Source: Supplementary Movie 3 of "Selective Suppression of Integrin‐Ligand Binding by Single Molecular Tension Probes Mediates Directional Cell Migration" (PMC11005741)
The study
The authors plate mouse embryonic fibroblasts (MEFs) on fibronectin-coated glass carrying molecular tension probes. Each probe presents an RGDfK peptide that binds integrin αvβ3 and breaks above a set nominal force: 12 or 56 pN (double-stranded DNA probes) or 198 pN (a PEG probe held by biotin-neutravidin). They ask how this force limit affects cells.

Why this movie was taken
It belongs to a set in which fibronectin is printed as circular islands of 1, 3 or 5 µm diameter, to control the size of cell-substrate contacts; this one shows 5 µm islands. The glass between islands is coated to repel cells. The left panel is a still drawing of the pattern (red, islands). The other three panels show cells on 12, 56 and 198 pN probes, left to right, in grey (apparently transmitted light), with the fibronectin islands in faint red. No drug is mentioned. Images every 10 min for 6 h; printed clock in minutes. Scale bars 50 µm.

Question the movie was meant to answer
How do the shape and area of cells on 5 µm islands change over time, and does this differ between the three probes?

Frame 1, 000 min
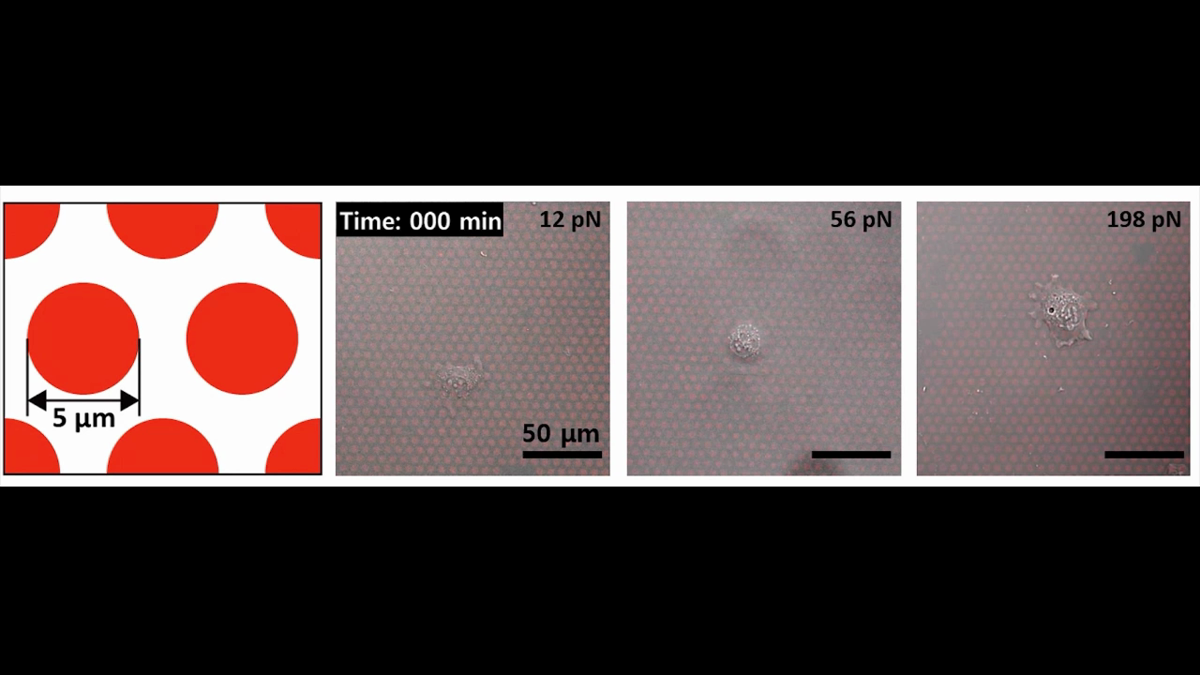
Each fibroblast is meeting a surface that limits both where it can adhere and how hard it can pull. Integrins bind ligand outside the cell and connect through talin and vinculin to actin. In fibroblasts generally, actin polymerisation pushes the edge outward while myosin II pulls on the new adhesions, and those that bear load mature and stabilise spreading. Here bonds to RGDfK, which αvβ3 binds tightly and α5β1 more weakly [PMC5109487], can carry only about 12, 56 or 198 pN before the probe ruptures. Any fibronectin sites left exposed could also engage α5β1 without that limit; whether they are blocked is not shown here. Adhesions should be confined to 5 µm islands, so a spreading cell must bridge repellent gaps to reach the next one. The test is whether the force limit changes that spreading.

The three cells start at different stages. The 56 pN cell is still rounded, about 20 µm across, with a beaded surface that probably reflects blebs or folded spare membrane; it already covers several islands but has no broad lamella. The 198 pN cell has pushed a thin, ragged skirt with pointed projections around its thick body, so it is actively spreading. The 12 pN cell is low in contrast with an irregular edge, suggesting a flattened, partly spread cell. With one cell per probe and possibly unequal times since landing, these differences cannot yet be credited to force.

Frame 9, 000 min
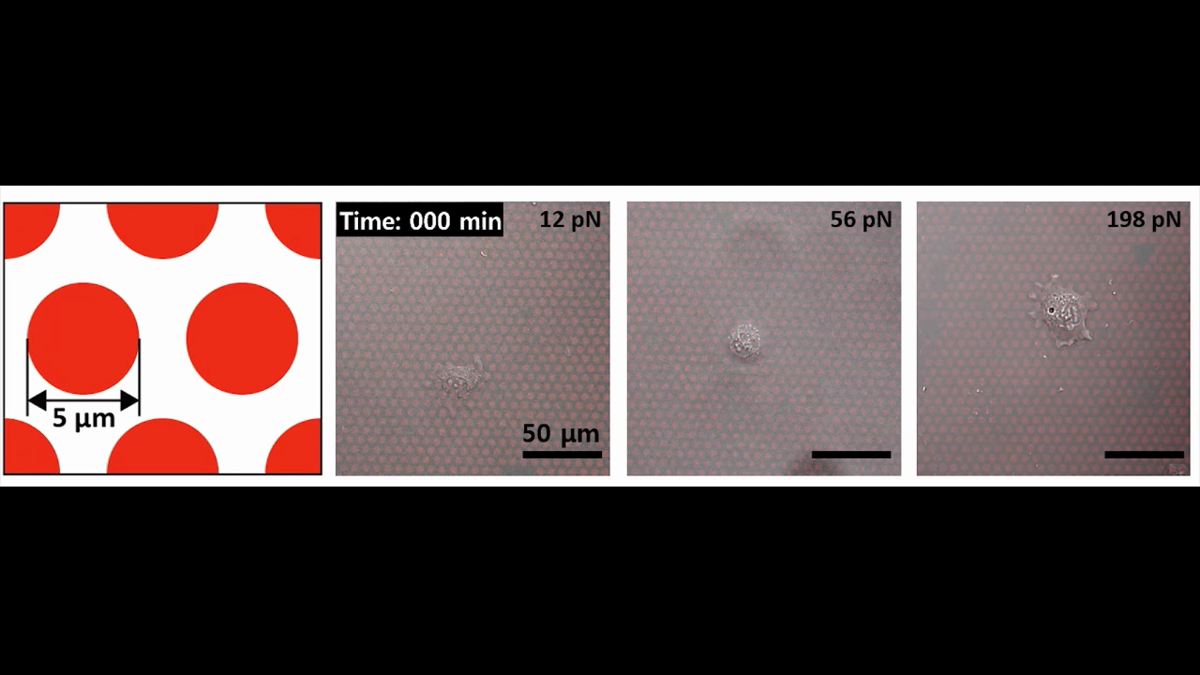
None of the three fibroblasts has changed, and no biological time has passed: the clock still reads 000 min, so this is the same time point held on screen. The stillness therefore says nothing about how stable the adhesions are, or whether αvβ3 bonds are holding or rupturing.

The 12 pN cell's edge does support the earlier reading that it is partly spread. A thin, finger-like process extends from its granular body across the island pattern, so this cell has already pushed membrane beyond its main body, probably by actin polymerisation. A process left behind as the edge pulled back could look the same, and only later time points can separate extension from retraction.

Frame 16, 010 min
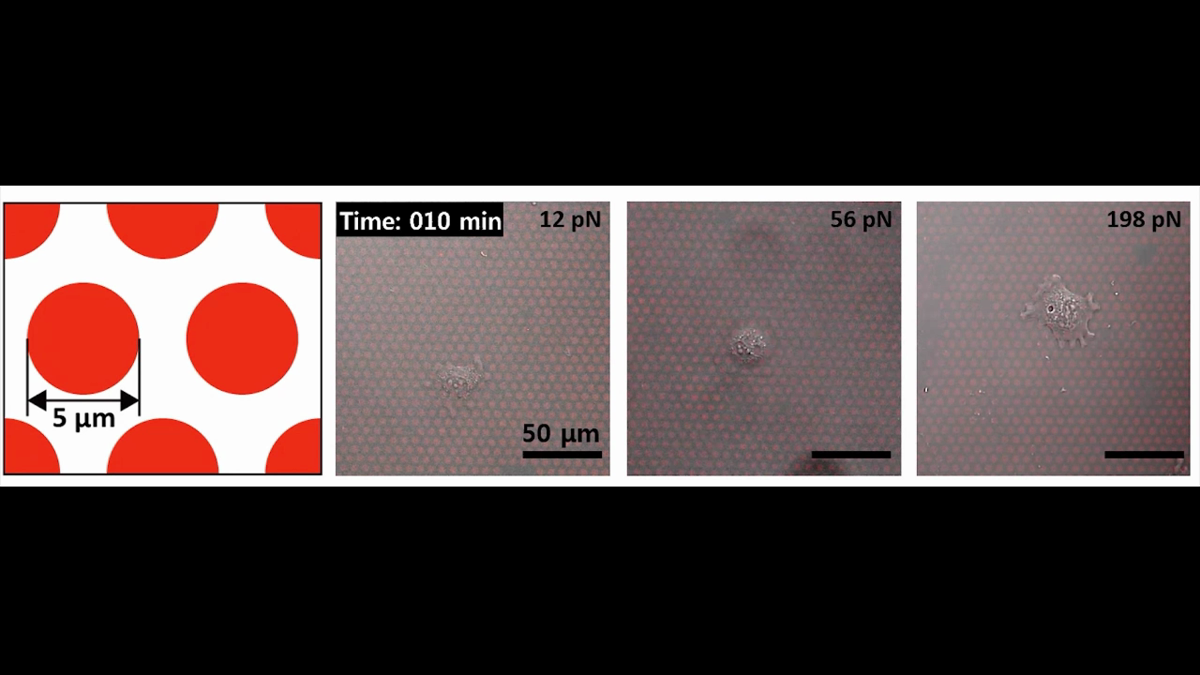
The 56 and 198 pN fibroblasts are remodelling at different rates in these first 10 minutes. The 198 pN cell is exploring the pattern most actively: its ragged skirt has been reshaped into several separate arms with blunt or forked tips, reaching further out on opposite sides of the thick body. Actin polymerisation probably drives these arms. Their separation fits an edge that is held where integrins find an island and unsupported over the repellent gaps, though individual adhesions are not visible here.

The 56 pN cell stays round and about the same size, but the beads on its surface have given way partly to branching ridges. Its cortex and membrane are therefore being reorganised without clear spreading, probably as blebs retract or spare membrane refolds. The panel's darkening is illumination, not biology.

The 12 pN panel still shows the picture from 000 min, so it says nothing yet about whether that cell is advancing, holding or retracting. The cells' different starting stages could still explain the contrast between the other two.

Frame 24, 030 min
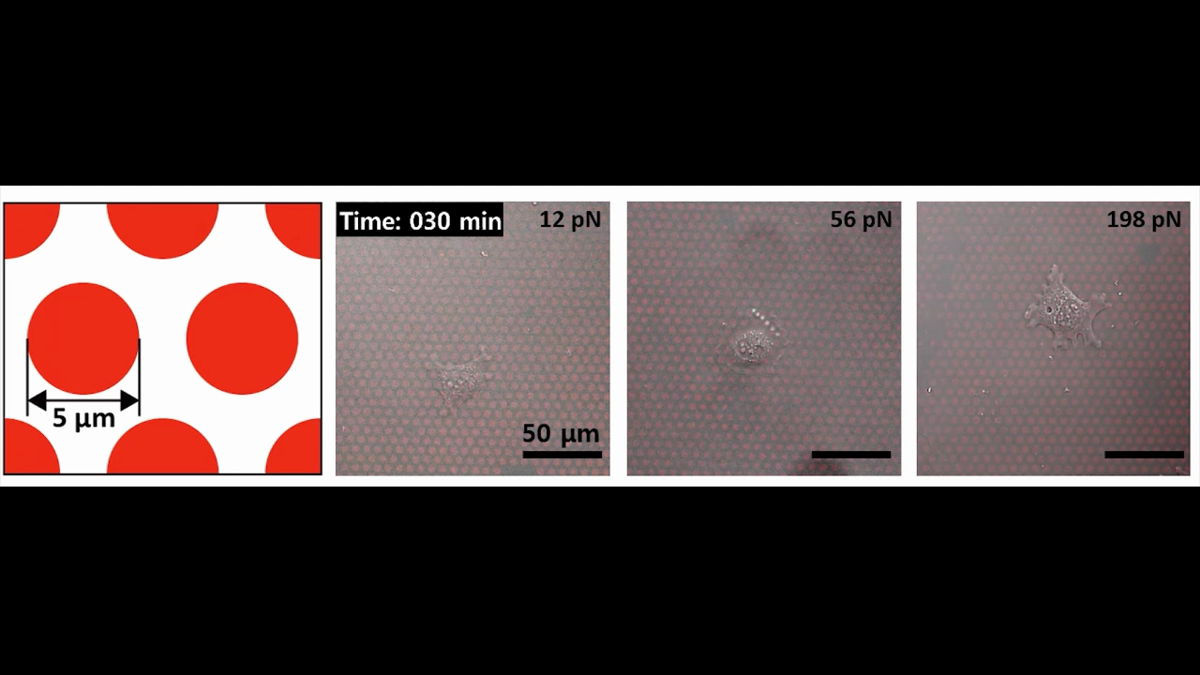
All three fibroblasts are now extending, and the 56 pN cell has begun to spread. Faint, thin margins appear outside its still-rounded, beaded body, probably lamella driven by actin polymerisation and drawing on the folded spare membrane. This fits integrins under the body having engaged enough ligand to support an edge. A row of about six evenly spaced beads lies beside the body in a single picture. The beads sit closer together than the islands, so they are not simply one adhesion per island; they could be swellings on a thin margin or fibre, or loose particles, perhaps one particle caught repeatedly as it drifted.

The 198 pN cell has consolidated its many small arms into fewer, larger extensions, with a long pointed one and a broad lobe separated by a concave edge. Such edges suggest a contractile cortex pulled between anchored corners.

The 12 pN cell has changed clearly in its first new picture: it has pushed out two corners, one with a forked tip, nearly 40 µm apart, and the edge between them curves inward. A low limit per bond therefore blocks neither protrusion nor, probably, pulling between anchored corners.

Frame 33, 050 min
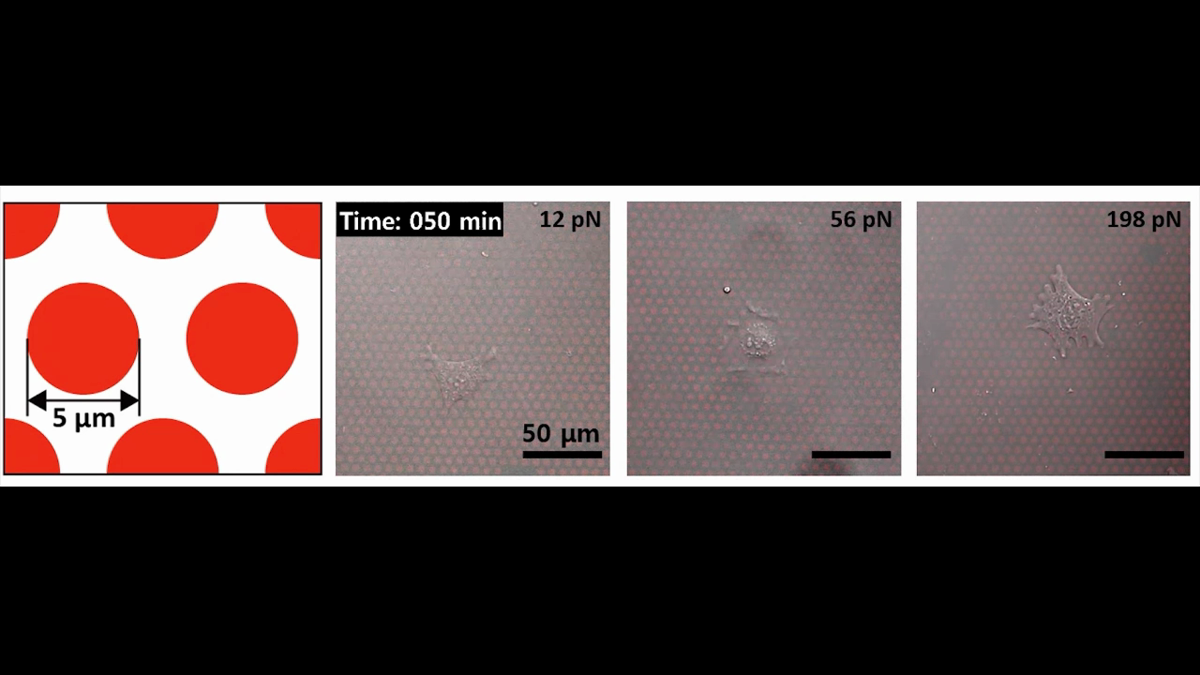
The 56 pN fibroblast has moved from a rounded cell to a thin, spread one, and its edge is now becoming uneven. By 40 min a lamella surrounds the body, with thickened patches at its margin, probably ruffles or points held at islands. By 50 min the margin is clearest as two opposing bands: one has advanced outward, the other stays nearly straight, and the side margin between them has faded. The body has narrowed too. Protrusion is probably concentrating where adhesions hold, while unsupported edge thins or withdraws. The row of beads noted earlier vanished while the cell kept spreading, so it was probably drifting material rather than part of the margin.

The 12 pN cell has lengthened its second corner into an arm, so its two tips are now just over 40 µm apart and the edge between them curves inward more symmetrically, which suggests that it is pulling between anchored corners. The 198 pN cell has rebuilt its edge into many finger-like projections, so its anchors are still being exchanged. No force-dependent ranking is evident yet.

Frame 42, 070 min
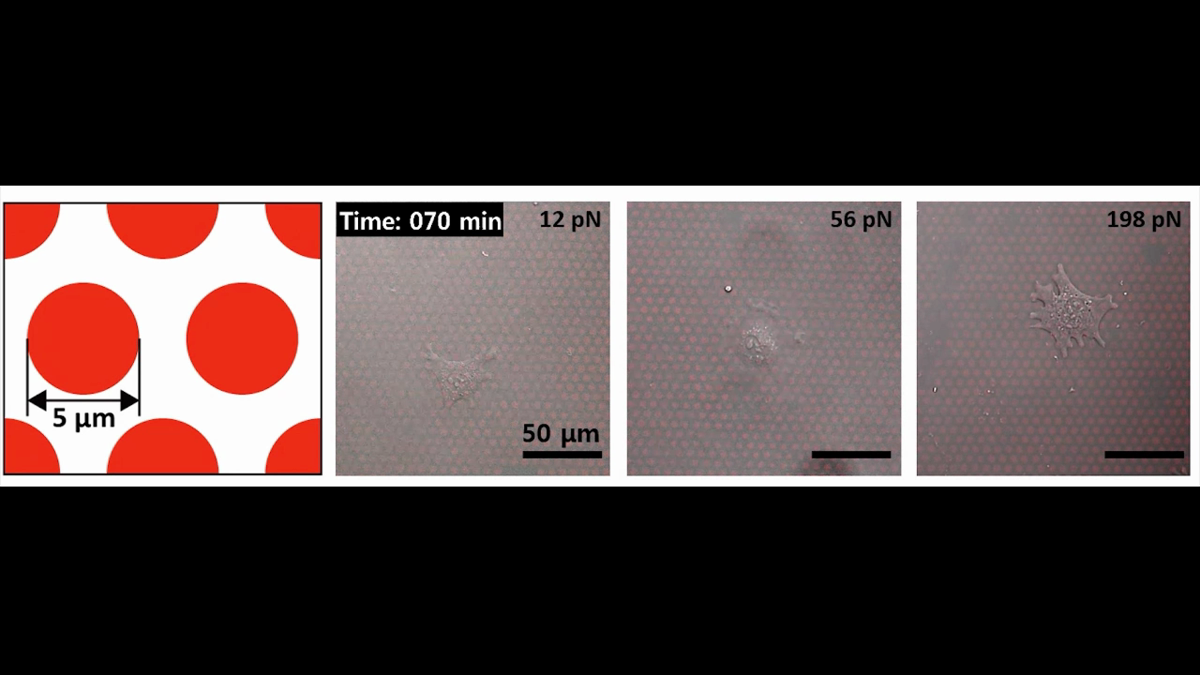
The 56 pN fibroblast keeps remodelling its thin margin, and no part of that edge has yet become a lasting front. By 60 min, the straight margin had broken into two short corners with an inward-curving edge between them, the opposite band had bowed into an arch, and a new ridge had risen on the flank. By 70 min the corners are gone, the flank ridge has shrunk to a small patch and the arch is faint, while the granular body stays in place. Features that last only 10 to 20 minutes fit actin-driven ruffles better than anchored edges, so my earlier suggestion that protrusion was concentrating at firm adhesions is weakened. The lamella may have withdrawn, or flattened until it gives too little contrast to see.

The 198 pN cell keeps its pointed arms, now with smoother concave edges between several of them, consistent with a contractile edge strung between anchors. The 12 pN panel repeats its 50 min picture with falling contrast, so whether that cell's two-armed shape persisted through these 20 minutes cannot be told.

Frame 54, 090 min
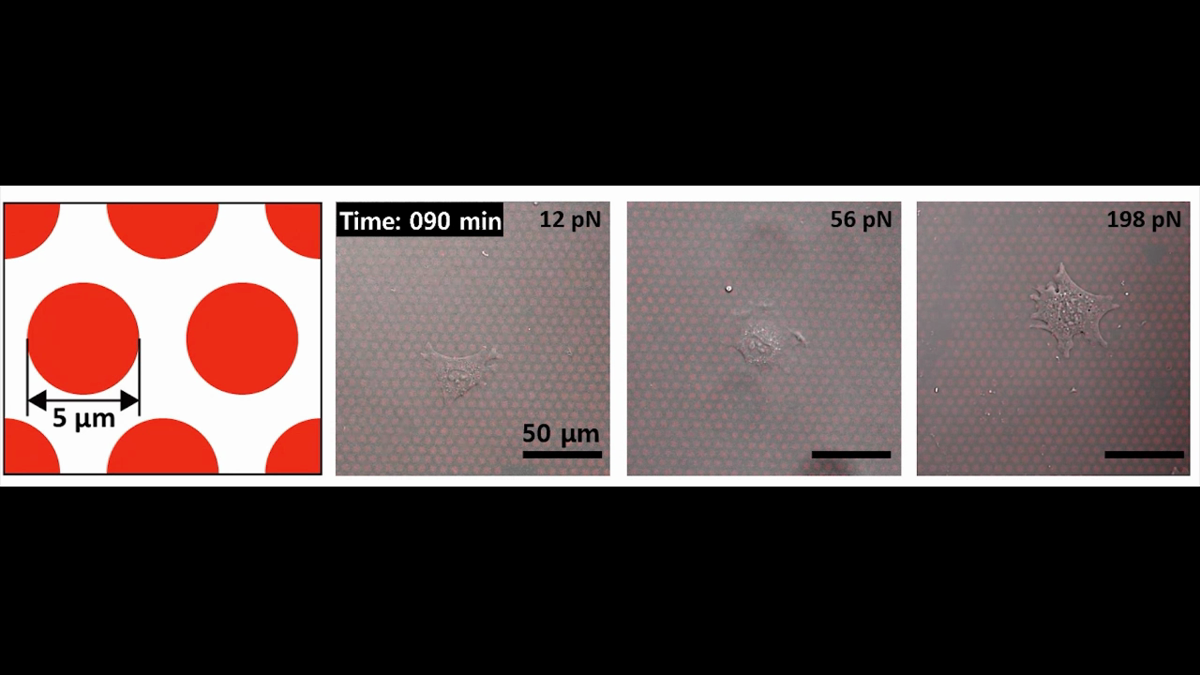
The 12 and 198 pN fibroblasts are settling into shapes held at a few corners. In the 12 pN cell, the edge between its two arms has smoothed by 80 min into a clean inward arc between tips nearly 50 µm apart, while both tips stay nearly in place. (At 90 min the same picture is repeated.) In fibroblasts on patterned adhesive substrates, such arcs are typically actomyosin bundles pulling between anchored corners. This one spans several islands, so the cell is probably not holding firmly to every island along its edge. The load may be shared among many αvβ3 bonds or carried by other integrins. In other cells, tethers rated near 40 pN did not support stable adhesion [PMC5109487], which makes a contribution from other bonds plausible here.

The 198 pN cell has lost or merged several small fingers, leaving fewer points with broader concave edges.

The 56 pN cell has regrown its flank patch into a curved ridge, and its arch is visible again. Its thin margin therefore either survived the earlier fading or re-formed. A short concave edge on the far side of the body appears by 80 min and is still there at 90, so one border now outlasts an interval, although firm corners are not yet evident.

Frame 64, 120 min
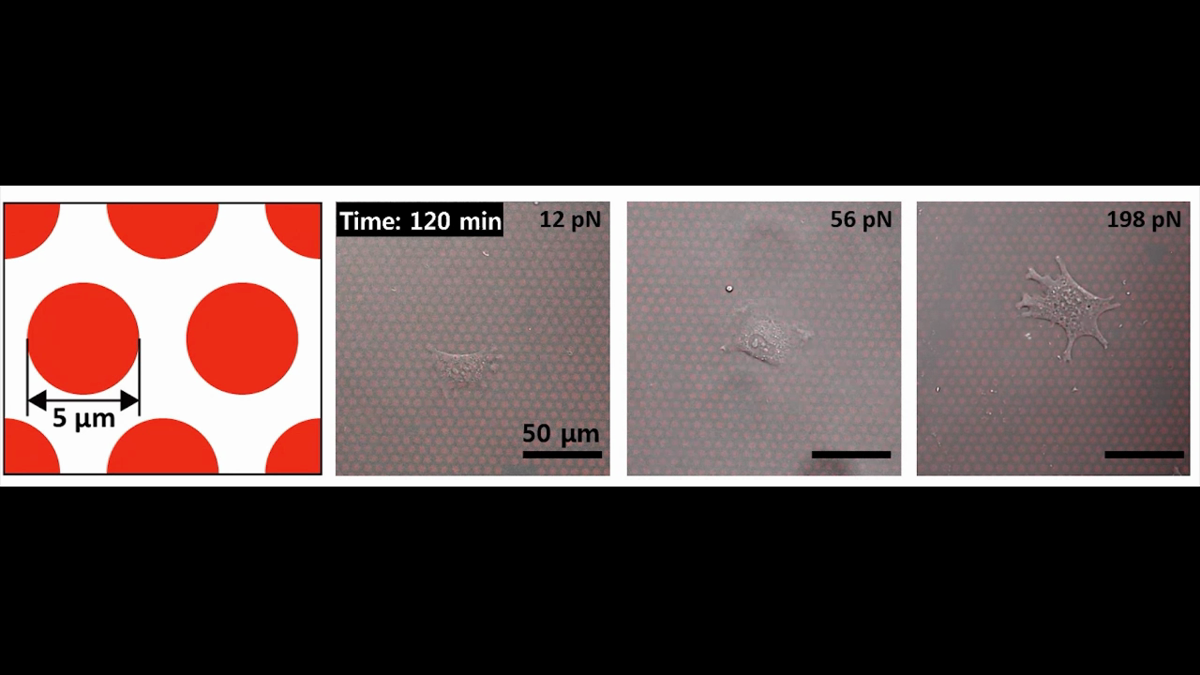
The fibroblasts are now reshaping mainly by tension between anchored corners. The 198 pN cell shows this best: its edges have curved deeply inward, leaving a star of narrow arms, some with broad or forked tips. Short spurs along its lower and side edges have been taken back while the two lower arms hold their places and an upper arm lengthens, so weak attachments are lost between a few strong ones. Myosin II probably draws in the edge between adhesions, and tips keep protruding onto new islands.

The 56 pN cell has moved from a rounded body with detached-looking ridges to a flatter, angular shape about 50 µm across. Its flank patch now joins the body as a blunt extension, and a pointed corner has formed on the opposite side, so its margin is starting to hold corners, though how long they last is unknown.

The 12 pN cell keeps its arc and both arms, while its opposite side has shortened and the granular body sits closer to the arc. This suggests partial retraction of weakly held edge, without loss of the main corners.

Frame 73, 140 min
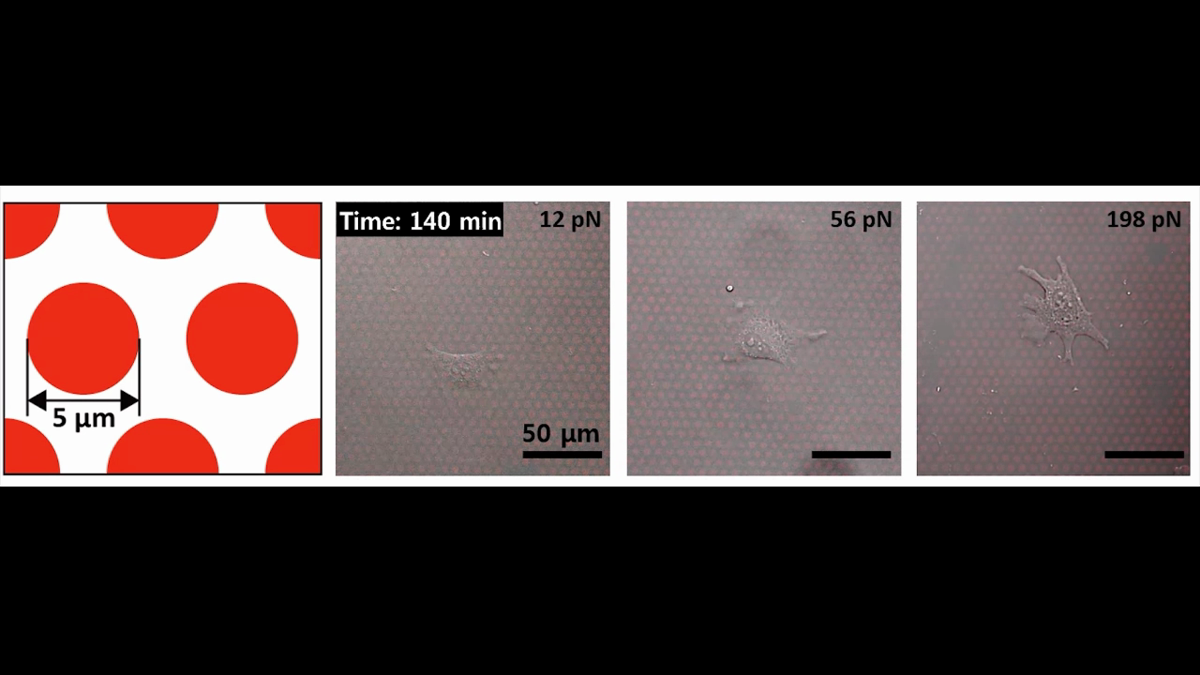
The 198 and 56 pN fibroblasts are now redistributing their anchors. The 198 pN cell keeps its star shape until 130 min, then by 140 min its side arm is gone and that flank has become one nearly straight edge. The opposite flank does the reverse: its spiky arms give way to a broader, thin lamella that reaches over new islands. Probably adhesions at the side arm released and myosin II pulled the freed edge in within about 10 minutes, while actin-driven protrusion spread the other side. A high rupture limit therefore does not make every arm permanent; cells can also disassemble adhesions from inside. The long upper arms and the two lower ones hold.

The 56 pN cell has turned its blunt flank extension into a slender arm with a swollen tip, and thin processes reach out on the opposite side. The tip probably stays held or advances while the edges beside it draw in, so this cell is now making corners like the others.

The 12 pN panel repeats one earlier picture while its contrast falls, so neither stability nor ligand loss can be read from it.

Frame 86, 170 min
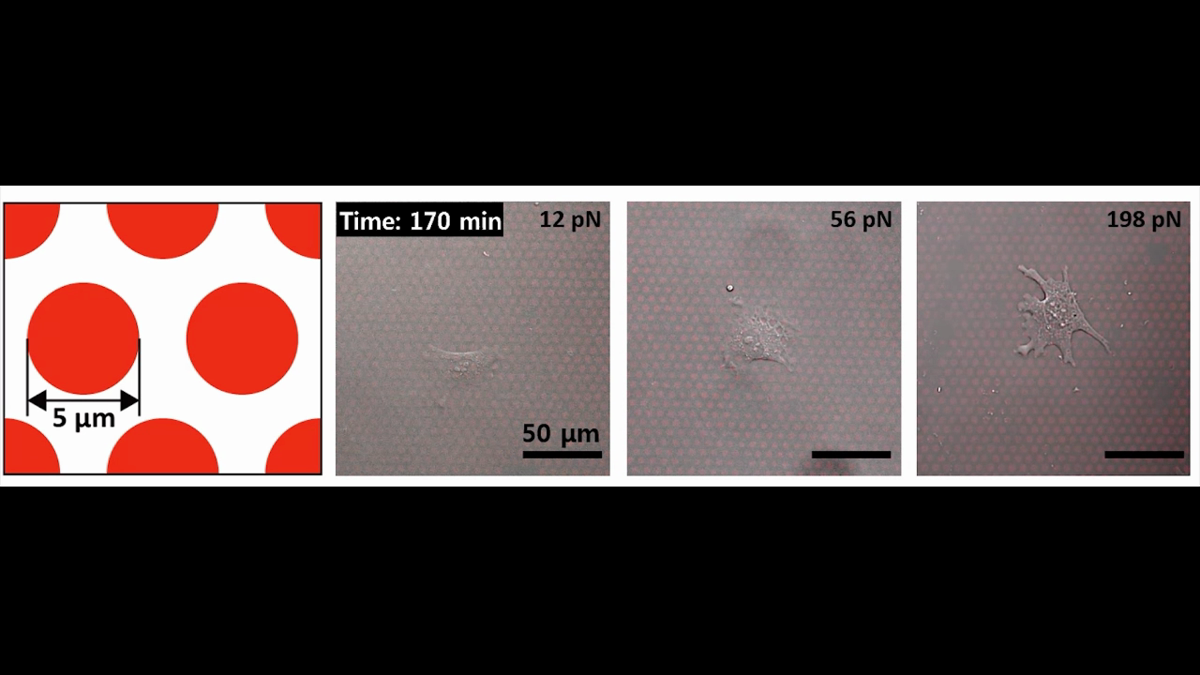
The 198 and 56 pN fibroblasts keep trading anchors, and the 12 pN cell has sent out a new process. In the 198 pN cell, the thin flank lamella of 140 min breaks up by 150 min into blunt, forked projections, and by 170 min the cell is a broader star with smooth concave edges between arms. This is the pattern expected if advancing lamella is kept where tips find islands and drawn back between them.

The 56 pN cell's slender arm thins and shortens from about 150 min and is lost by about 170 min, so that tip did not become a lasting corner. The body then broadens, and corners on the opposite side come to bound its edge, which suggests a shift in where adhesion and traction are concentrated.

The 12 pN cell keeps its arc and, in its one new picture, has a process about 15 µm long with a flared tip on the side away from the arc. Its tip has probably found an island, and it shows that this cell still protrudes on the side that had shortened. The same picture is repeated to 170 min, so how long the tip holds cannot yet be told.

